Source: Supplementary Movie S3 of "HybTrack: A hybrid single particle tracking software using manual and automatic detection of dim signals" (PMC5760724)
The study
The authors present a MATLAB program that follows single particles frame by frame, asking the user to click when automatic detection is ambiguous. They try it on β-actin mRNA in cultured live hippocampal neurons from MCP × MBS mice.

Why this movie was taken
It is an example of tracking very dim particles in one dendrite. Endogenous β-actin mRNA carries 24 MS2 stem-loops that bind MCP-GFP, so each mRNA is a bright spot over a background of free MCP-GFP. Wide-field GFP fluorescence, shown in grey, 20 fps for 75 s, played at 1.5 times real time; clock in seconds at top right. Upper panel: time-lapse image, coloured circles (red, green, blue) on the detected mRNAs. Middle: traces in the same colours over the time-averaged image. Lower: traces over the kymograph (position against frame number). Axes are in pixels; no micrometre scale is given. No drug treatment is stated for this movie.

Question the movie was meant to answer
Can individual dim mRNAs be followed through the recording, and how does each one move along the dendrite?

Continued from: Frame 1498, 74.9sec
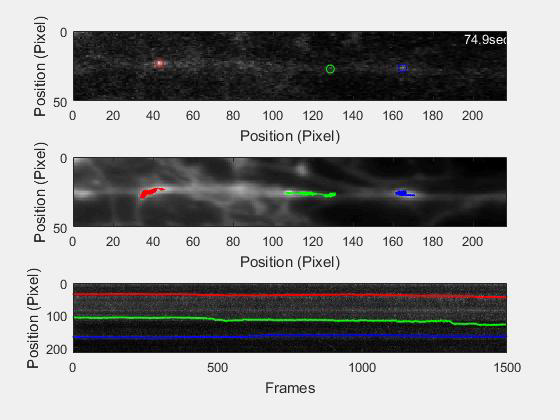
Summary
Dendritic β-actin mRNAs supply actin far from the nucleus. In other work, motors carry them in ribonucleoprotein particles between long rests. Here 24 MS2 loops gather MCP-GFP on each transcript, and three are followed along one shaft.

For about 20 s all three stay within a few pixels, which suggests tethering or caging. Between about 20 and 27 s the crowded-stretch mRNA and then the middle mRNA shift toward the far one; the middle one hops, recoils at 29.3 s and settles about seven pixels on, while the crowded-stretch one gains three or four. From 30 to 34 s the far mRNA moves about five pixels the opposite way in two parts, and from about 56.5 s it drifts half of the way back. Between 42.5 and 45.6 s an unmarked spot runs about 40 pixels along a slanting neurite, past the far mRNA and out of view. The middle mRNA dims at 56 s, hops seven or eight pixels at about 65.5 s and about three more at 69.9 s; the crowded-stretch mRNA hops about three at 69.5 s. The surrounding neurites do not shift. Net displacements are roughly 9, 22 and −2 pixels for the crowded-stretch, middle and far mRNAs.

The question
Partly. All three mRNAs receive continuous traces, and spots that fade often recover nearby, so following dim transcripts is feasible. The far mRNA stays visible throughout, although it dims steadily. The crowded-stretch mRNA is weak from about 37 to 60 s and distinct late. The middle mRNA is traceable until 55.7 s, cannot be told from free MCP-GFP between 56 and 65 s, is clear again from 66 to 69.8 s and faint thereafter, so its late position has support but its identity across the gap is uncertain. The only sustained run belongs to a spot that was not tracked.

Each marked mRNA mainly dwells, with brief shifts. Without a micrometre scale, known soma direction or ground truth, speed in physical units, transport direction and tracking accuracy remain unanswered.

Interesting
1. The unmarked spot runs one way for about 3 s and speeds up, while the marked mRNAs rest. This looks like motor transport; known β-actin runs average about 1 µm/s and need intact microtubules (PMC5783941). Confidence: high for the run, moderate that it is β-actin mRNA. Test: calibrated imaging of the same field with and without acute microtubule disruption.

2. The middle mRNA's larger moves are mostly quick forward hops, each well under a second, between long rests, while the far mRNA wanders out and partly returns. This could mean brief motor pulls beside loose confinement. Confidence: low to moderate. Test: acute motor or actin inhibition, with a marker for dendrite movement.

3. The middle mRNA, brightest at the start, dims after leaving its first site and partly recovers, while the crowded-stretch mRNA brightens late. Bleaching alone does not fit, though it could explain the far mRNA's steady decline. Movement through focus is likely; separation of several mRNAs sharing one granule is possible, though no lasting bright line remains at the old site. Confidence: moderate for the changes, low for cause. Test: fast z-stacks with single-RNA intensity calibration.

